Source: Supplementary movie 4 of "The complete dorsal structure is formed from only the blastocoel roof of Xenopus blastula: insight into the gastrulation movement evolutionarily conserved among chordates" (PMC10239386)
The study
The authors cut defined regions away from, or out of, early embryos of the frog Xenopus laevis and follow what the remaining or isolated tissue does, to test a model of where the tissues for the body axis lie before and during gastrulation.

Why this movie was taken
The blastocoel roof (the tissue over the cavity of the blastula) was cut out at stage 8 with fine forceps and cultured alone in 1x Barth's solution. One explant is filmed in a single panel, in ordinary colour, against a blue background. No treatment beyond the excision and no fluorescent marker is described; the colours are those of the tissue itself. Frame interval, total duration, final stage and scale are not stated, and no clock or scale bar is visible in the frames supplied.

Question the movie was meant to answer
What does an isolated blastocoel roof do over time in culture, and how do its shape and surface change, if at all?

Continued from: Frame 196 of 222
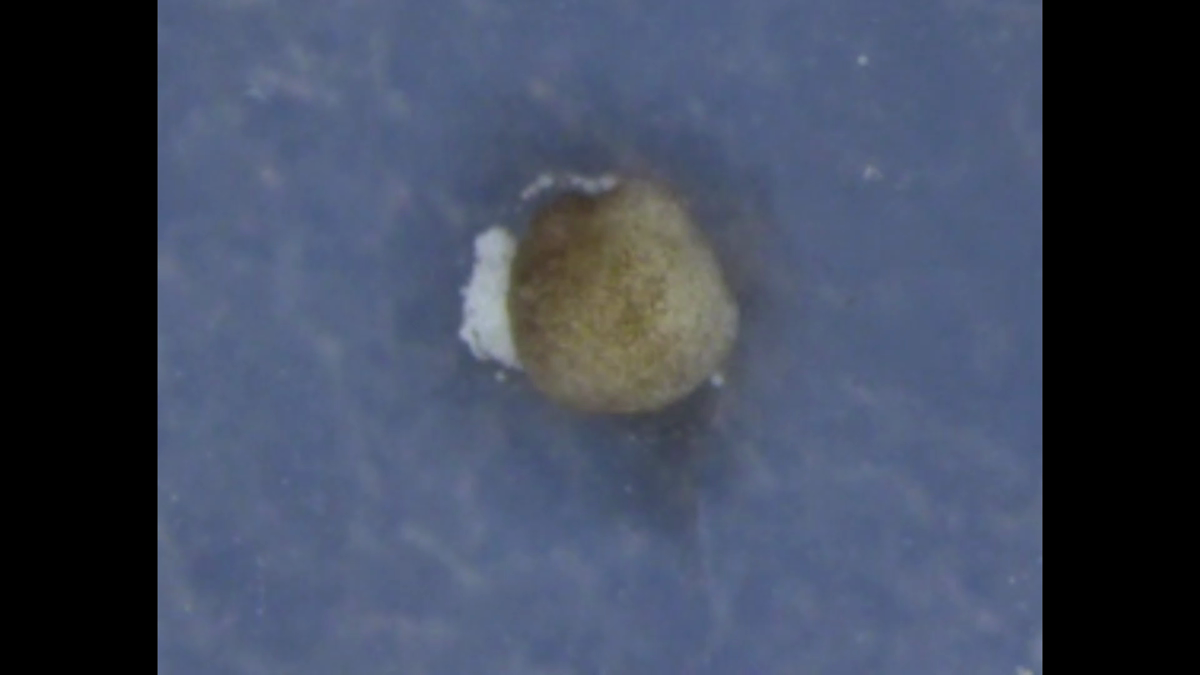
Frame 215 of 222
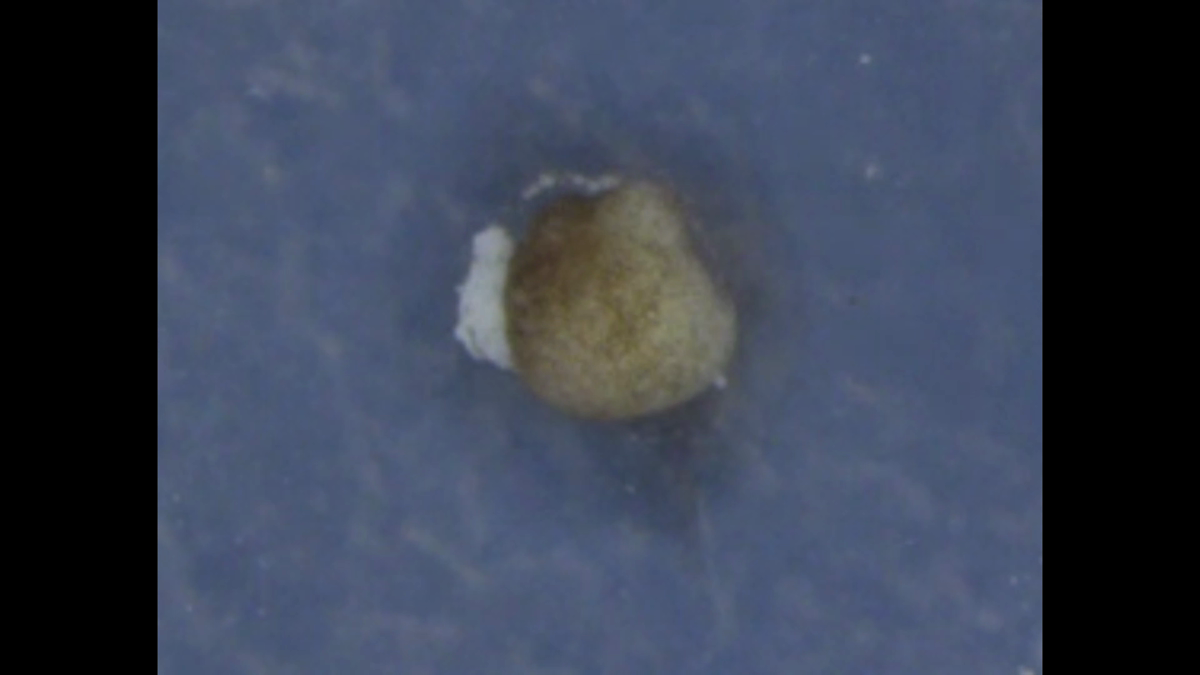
The explant slowly remodels the face it exposed when it rolled over: a pale lobe beside the darkest pigmented patch becomes more distinct, and the flank between this lobe and the next bulge sinks from nearly straight to shallowly concave. The lobe's border with the pigmented patch also sharpens. These changes build gradually, so they look like continuing tissue movement rather than another tipping event.

Uneven tension in the epithelium, or rearrangement of the deep cells beneath it, is probably buckling the surface. The lobe could also be part of the earlier hidden fold coming back into view, because the central flecks drift slightly toward the chalky mass, as a small roll would carry them. The flank next to that mass bulges outward a little and appears to nudge the debris along.

The epithelium still looks continuous, with no exposed deep cells evident and no new shedding. The lobe remains a local bulge: the explant's overall size hardly changes, and it shows no axial elongation.

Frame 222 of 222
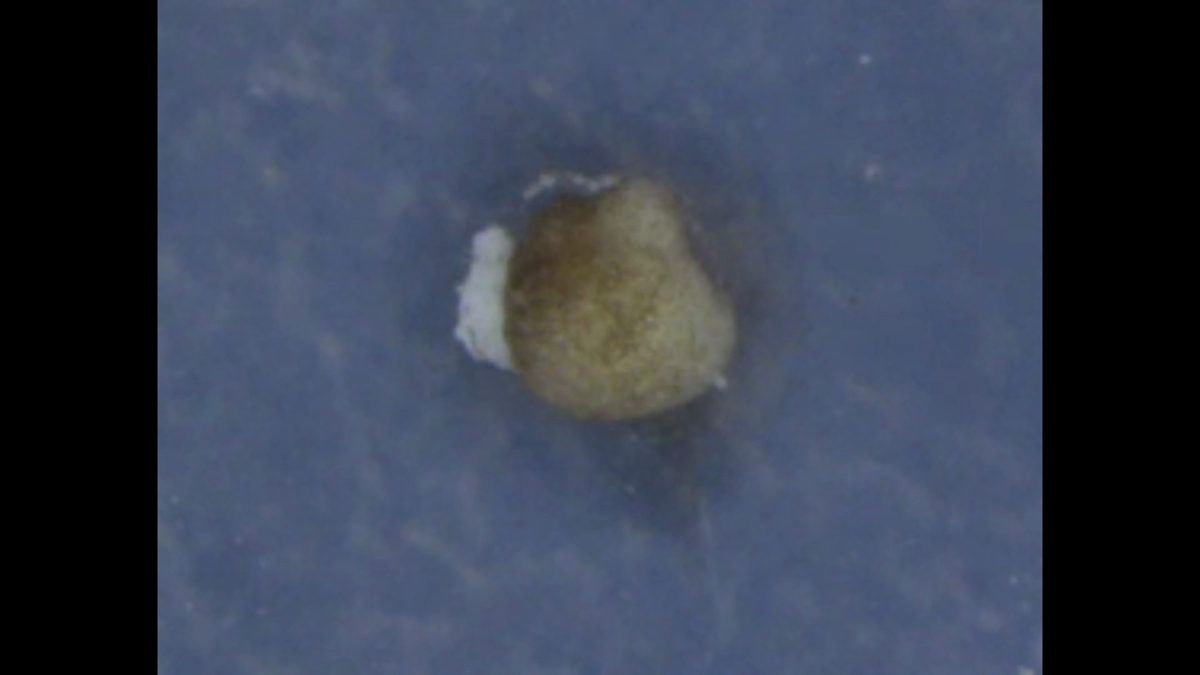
The explant keeps remodelling slowly to the end: the concave flank between the pale lobe and the neighbouring bulge deepens slightly, so both stand out a little more. The change is small but runs in the same direction as in the last interval. The debris and dish marks stay in place, while the central flecks hardly shift, so local buckling from uneven epithelial tension or deep-cell rearrangement fits slightly better than rolling, though a small roll remains possible.

The movie therefore ends with a compact, lobed mass whose visible face is covered by continuous-looking epithelium. The isolated roof closed its cavity, enclosed many of its exposed deep cells, shed some tissue, folded and rolled over, but never elongated along an axis: its longest dimension ends about 15% shorter than at the start. Lack of elongation fits untreated animal caps, which in other work form atypical epidermis (PMC8282838). The directed advance of the pale sector, the groove and the lobed outline, however, go beyond simple rounding into a ball. The dorsal part of the roof can also be specified as neural tissue without vegetal contact (PMC406387), so a missing axis does not prove that the explant is uninduced or epidermal. The face turned away remains unseen.

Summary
The excised blastocoel roof has a cohesive pigmented epithelium over pale deep cells, and these layers reorganise without the rest of the embryo. No time scale is given, so times are frame numbers. From frames 1 to 24, the open cup closed its hollow and the epithelium advanced over the exposed deep cells, as known for animal caps, where edge contraction and cell cohesion probably drive closure. By frame 64, only a small bare patch remained. From 64 to about 120, a sparsely pigmented sector pushed across the explant as a coherent sheet, stretched into a band and bent into a hook. By 106, a chalky mass had separated, probably dead or dying cells. From about 122 the surface movement became mainly a slow roll, which carried the pale lobe back. A new groove cut across the lobe by 153, and its lip came to overhang the recess by 167. The roll sped up abruptly at 186–188 and showed another face. The explant ended compact and lobed at 222.

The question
The movie answers this partly. The isolated roof closes and rounds up, and its surface changes from exposed deep cells to continuous-looking, pigmented or flecked epithelium (1–64). A pale sector then extends locally (76–120), a groove forms (142–153), and the piece finishes as a compact, lobed mass (222). The whole never elongates: its longest dimension falls by about 15% from start to end. Under similar filming, the embryo in Supplementary file 3 of the same study lengthens plainly, from nearly round to about 1.7 times as long as wide by its frame 125, so such a change would have been visible. Missing elongation fits untreated caps, but local extension and folding exceed simple rounding. Because isolated dorsal cap can form neural tissue (PMC406387), shape alone does not show that this roof is epidermal. One explant without a clock, fate markers or control cannot establish timing, typical behaviour or tissue identity, and the roll hides the groove.

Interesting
1. The sparsely pigmented sector advances as a unit and overrides its pigmented neighbour (64–120), lengthening more than a rigid roll allows. It could be dorsal or marginal tissue undergoing local convergent extension, or passively buckling epithelium. The deformation is fairly certain; its identity is a guess. Its later retreat (122–171) is mostly rolling. Lineage-label the dorsal and marginal sectors, stain for *chordin*, *brachyury*, *sox2* and epidermal keratin, and compare smaller cuts held still in agarose.

2. A groove arises within the lobe (142–153). It could reflect apical constriction or compression. The fold is fairly certain, its cause is not; its apparent deepening afterwards is largely the roll, and pigment first placed on the lip partly lay behind it. Image membranes and active myosin, use laser cuts to measure tension, and inhibit myosin locally.

3. The remaining bright tissue is partly shed rather than enclosed (94–106). The epithelium may expel damaged or poorly adherent cells, while other deep cells could turn epithelial in place, as in deep-ectoderm aggregates (PMC6994656). Shedding is clear; death, active expulsion and conversion are only possible causes. Use a viability dye, caspase staining and labelled deep and surface cells, and vary dissection damage.

